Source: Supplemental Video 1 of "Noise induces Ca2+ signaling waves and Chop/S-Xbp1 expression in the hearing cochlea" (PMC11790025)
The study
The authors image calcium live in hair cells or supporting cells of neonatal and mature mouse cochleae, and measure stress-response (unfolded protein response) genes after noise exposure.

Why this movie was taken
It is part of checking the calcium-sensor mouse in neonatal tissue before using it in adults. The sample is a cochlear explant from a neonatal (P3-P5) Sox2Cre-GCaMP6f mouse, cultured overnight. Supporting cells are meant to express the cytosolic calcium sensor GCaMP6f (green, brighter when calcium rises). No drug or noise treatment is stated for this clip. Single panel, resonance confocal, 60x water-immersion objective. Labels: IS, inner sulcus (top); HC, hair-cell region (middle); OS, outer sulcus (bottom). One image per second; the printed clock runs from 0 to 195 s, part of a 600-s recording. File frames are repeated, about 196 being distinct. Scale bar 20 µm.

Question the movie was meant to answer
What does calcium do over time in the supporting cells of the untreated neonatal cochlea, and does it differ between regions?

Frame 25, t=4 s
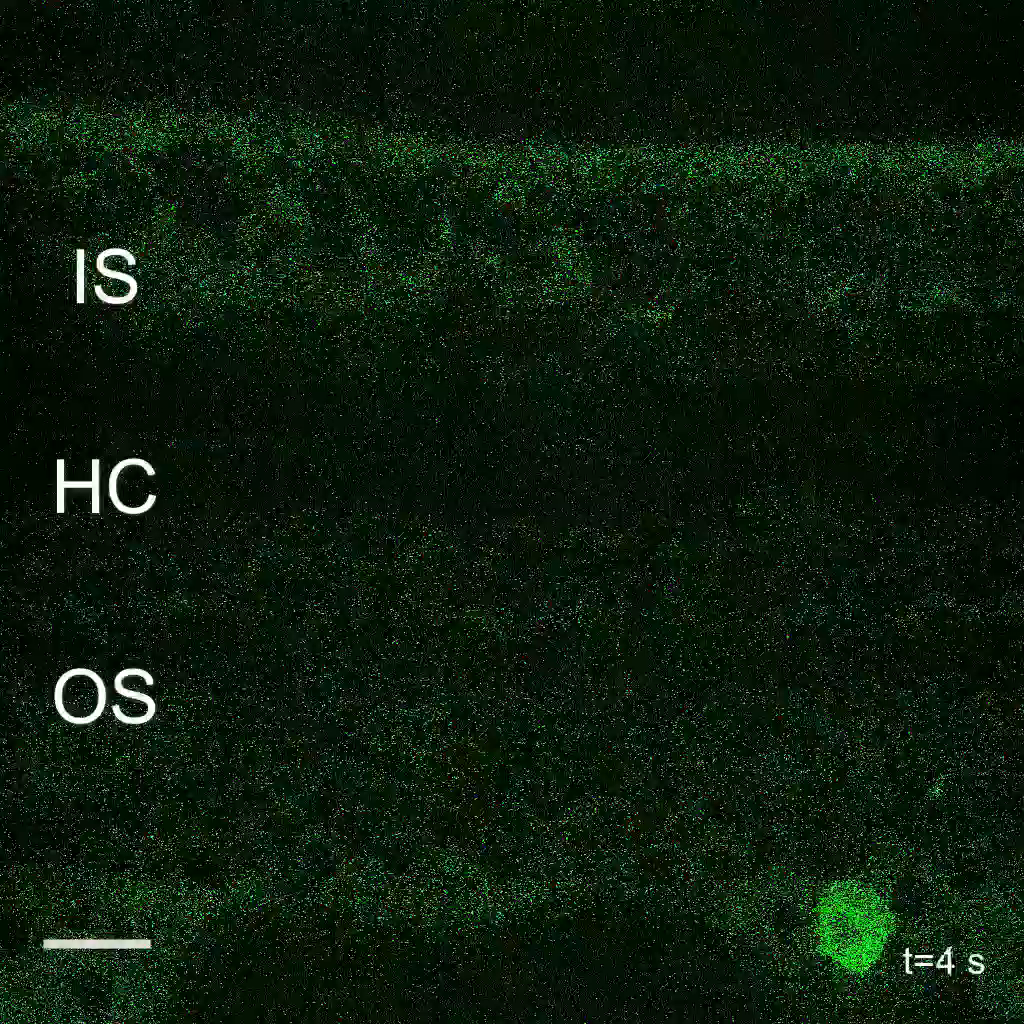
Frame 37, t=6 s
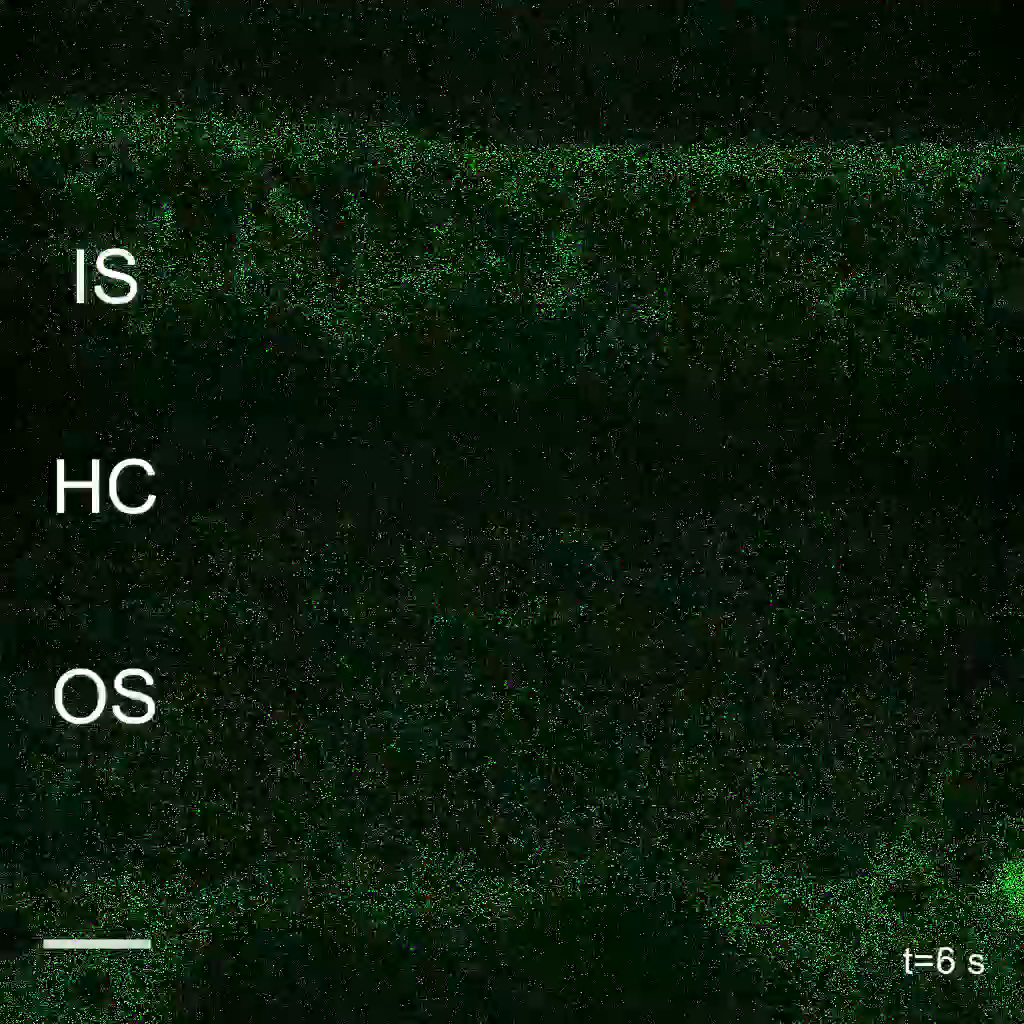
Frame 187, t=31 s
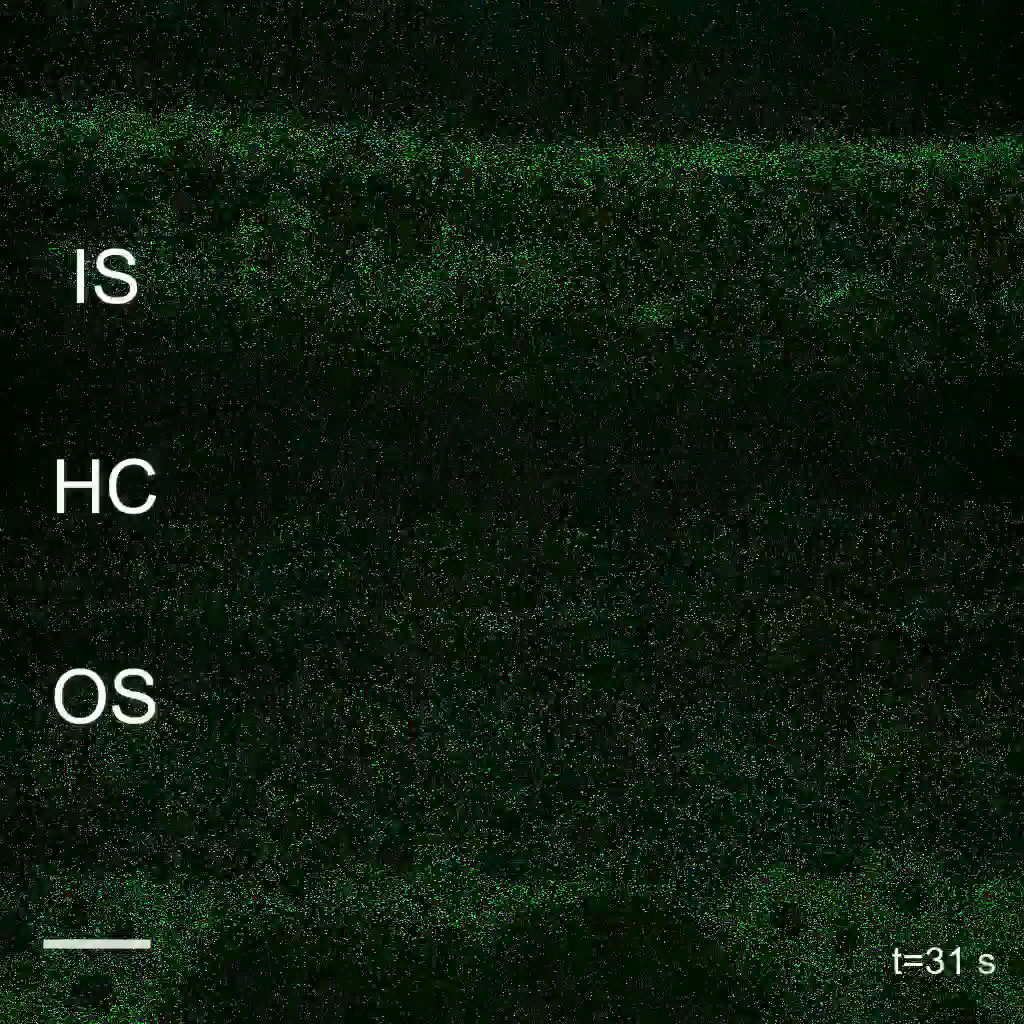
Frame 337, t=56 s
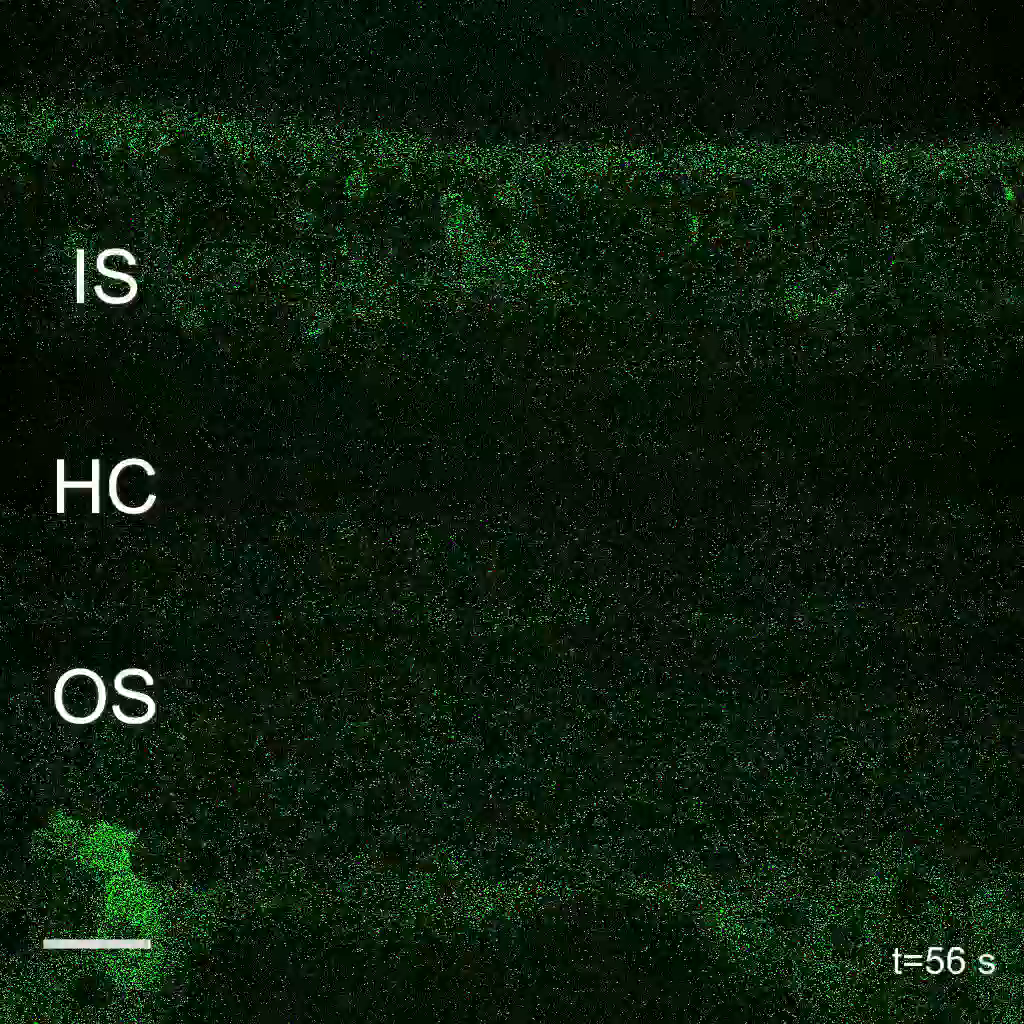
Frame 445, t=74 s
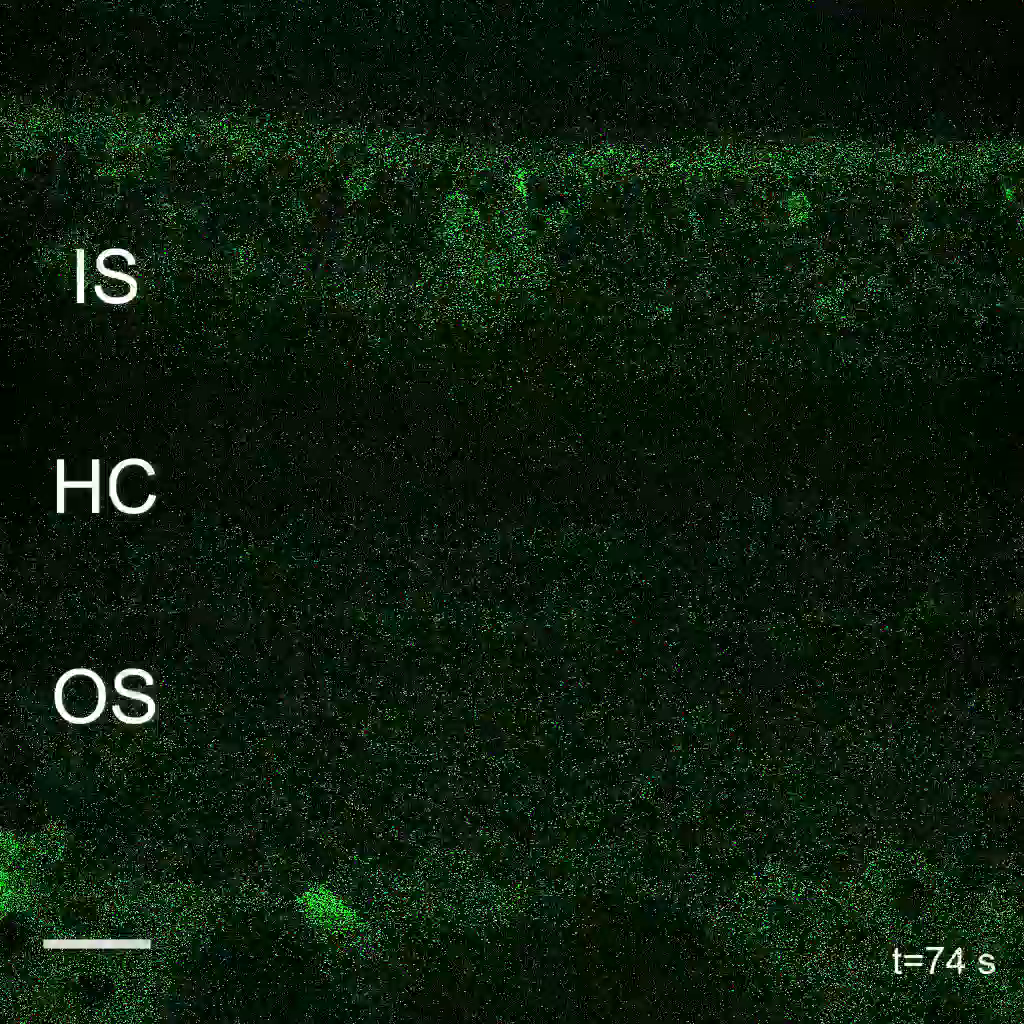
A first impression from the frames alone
A fixed outer sulcus ensemble responds almost all-or-none with the same outline. The same touching cells light up with nearly the same outline at 5, 36, 75, 100 and 176 s (partly at 137 and 149 s). The same medial cells appear as dimmer rings around dark nuclei each time. The preceding activity differs: a starter cell at 4 and 175 s, a lateral cell at 35 s, no visible precursor at 75 s, an adjacent cell at 99 s and a travelling run at 147-149 s. A simple diffusing wave should give outlines that depend on where it began. A constant border suggests a discrete functional unit, set by junctional coupling, receptor level or shared ATP release (inference). Spatially fixed calcium domains in this lateral cell population are not explained by the background.

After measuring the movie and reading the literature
Same cochlear cells repeatedly flash as a group
In one neonatal mouse cochlea, three or four large outer sulcus cells fired calcium together in 7 of 23 local waves and were essentially never recruited in part, but the cells around them varied, so this looks like a reliable patch within ordinary travelling waves and not a unit with a fixed outline.

The first reader saw touching outer sulcus cells light up repeatedly with one outline. The flashes are real, but three parts fail. The outline varies: the far-right cell is missing at 36 s and weak at 75 s, the left ring cell is missing at 137 s, and two medial cells swap. The starters at 4 and 175 s are the same cell. And overlap of the whole footprint, 0.675, lies within what even spreading through responsive tissue gives (95% limit 0.687).

What holds is narrower. After collapsing repeated frames and checking drift, three to four large cells form a core. In 23 waves of that part of the strip it was recruited fully in seven and not at all in 16, with no partial case at thresholds of 25-30 grey levels; lower or higher thresholds add one partial wave. I ran the comparison the first reader proposed: neighbouring sets of equal size along the strip. For sets of 12 regions the best core set was fully recruited in 0.90 of its waves, against a maximum of 0.60 elsewhere. For sets of four to six regions other sites nearly match it, and picking the best favours the core. A second, middle group also recurs in 6 of 7 examined waves.

Firing is sequential, not instantaneous: at 4 and 175 s one cell leads, and at 147-149 s the wave enters from the left cell by cell.

The borders are uneven. One of six waves in the left neighbours enters the core, though the core had usually been silent longer than its shortest interval. No core wave enters those neighbours, but they had fired 4-20 s before, less than their own shortest interval of 23 s, so they may simply have been refractory. On the right the wave runs on to the next cell in six of seven events, while 0 of 5 waves starting there enter the core (post hoc p=0.015).

The best account is an ordinary fast wave (27.9 um/s in the paper) crossing a patchy sheet with one reliably recruited patch. Coupling, receptor level and ATP release are untested; there is no blocker or dye here. The paper reports wave speed, distance and rate, and one outer sulcus trace with repeated peaks (Figure 5D), but not which cells fire together. Fly wing discs already show wave borders and recurring start points, so this is a new case of a known kind. It is one group in one explant; no other movie shows neonatal supporting cells. The full 600-s recordings, with and without carbenoxolone, would decide.

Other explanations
1. Snapshots of an ordinary travelling wave as the whole explanation (about 25%). For: the paper's outer sulcus speed is 27.9 um/s and the group is about 60 um across, so a wave from its middle fills it in one image; same-start nulls match 5/100/176; r1 follows one image later in 6 of 7. Against: 0 of 23 completed waves leave the core half-recruited at thresholds 25-30, while other same-size sets of 12 are mostly partial.

2. Refractory neighbours (about 30% as a contributor). For: n1/n2 had fired 4-20 s before five of the core waves they did not join, under their shortest interval of 23 s; c5 fired 6 s before its omission at 36. So the left border seen from the core side needs no structural barrier. Against: the inward block (5 of 6) and the r1-first block (5 of 5) mostly occur when the core had been silent longer than 12 s (only the 45 s event was earlier, at 9 s); c5 was silent 30 s before 75.

3. Focal plane or tissue limit (about 20% as a contributor). For: dark tissue below the strip, dim medial cells, no lateral signal near x 590-620. Against for this group's left edge: n1/n2 are visible beside c1/c2 and flash brightly. Not tested with depth.

4. Repeated frames, drift, saturation (under 2%): checks.

5. Explant damage: cannot tell; PMC11695946 attributes very large explant waves mostly to damage.

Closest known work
Nearest: PMC5317010 (opened), fly wing disc: waves confined by tissue borders, recurring initiation points, spikes in local groups of neighbours. Same kind of behaviour; different tissue and scale. Left as new: a case in neonatal outer sulcus, one group in one explant.
PMC11790025 (source, opened): same waves, repeated peaks at one site; no analysis of which cells fire together.
PMC8601605 (opened): initiator and standby cells joined by gap junctions; a possible mechanism, not cochlea.
PMC8455828 (opened): neonatal Hensen's cells spontaneous but uncoordinated with other support cells in the passages read.
PMC6312409 (opened): adult cochlea slow waves whose end point varied; the opposite on termination.
PMC13237392 (opened): review stating no spontaneous waves originate in the lesser epithelial ridge.
PMC6484507, PMC13402436, PMC11695946, PMC7015667, all opened: no recurrent lateral supporting-cell group in the passages read; PMC13402436 has a calcium boundary in inner supporting cells.

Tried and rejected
Splices, drift, saturation as causes. Strictly constant outline: rejected. 'Same medial cells each time': rejected. 'Different starters' at 4 and 175 s: rejected, same cell. Pixel overlap as proof of a unit: within the isotropic null. Outgoing left border as a structural barrier: weakened, neighbours had recently fired. Matching Figure 3A to this field: not possible. Footprint test in noise-exposed adult movie s151: too few, long spreading waves.

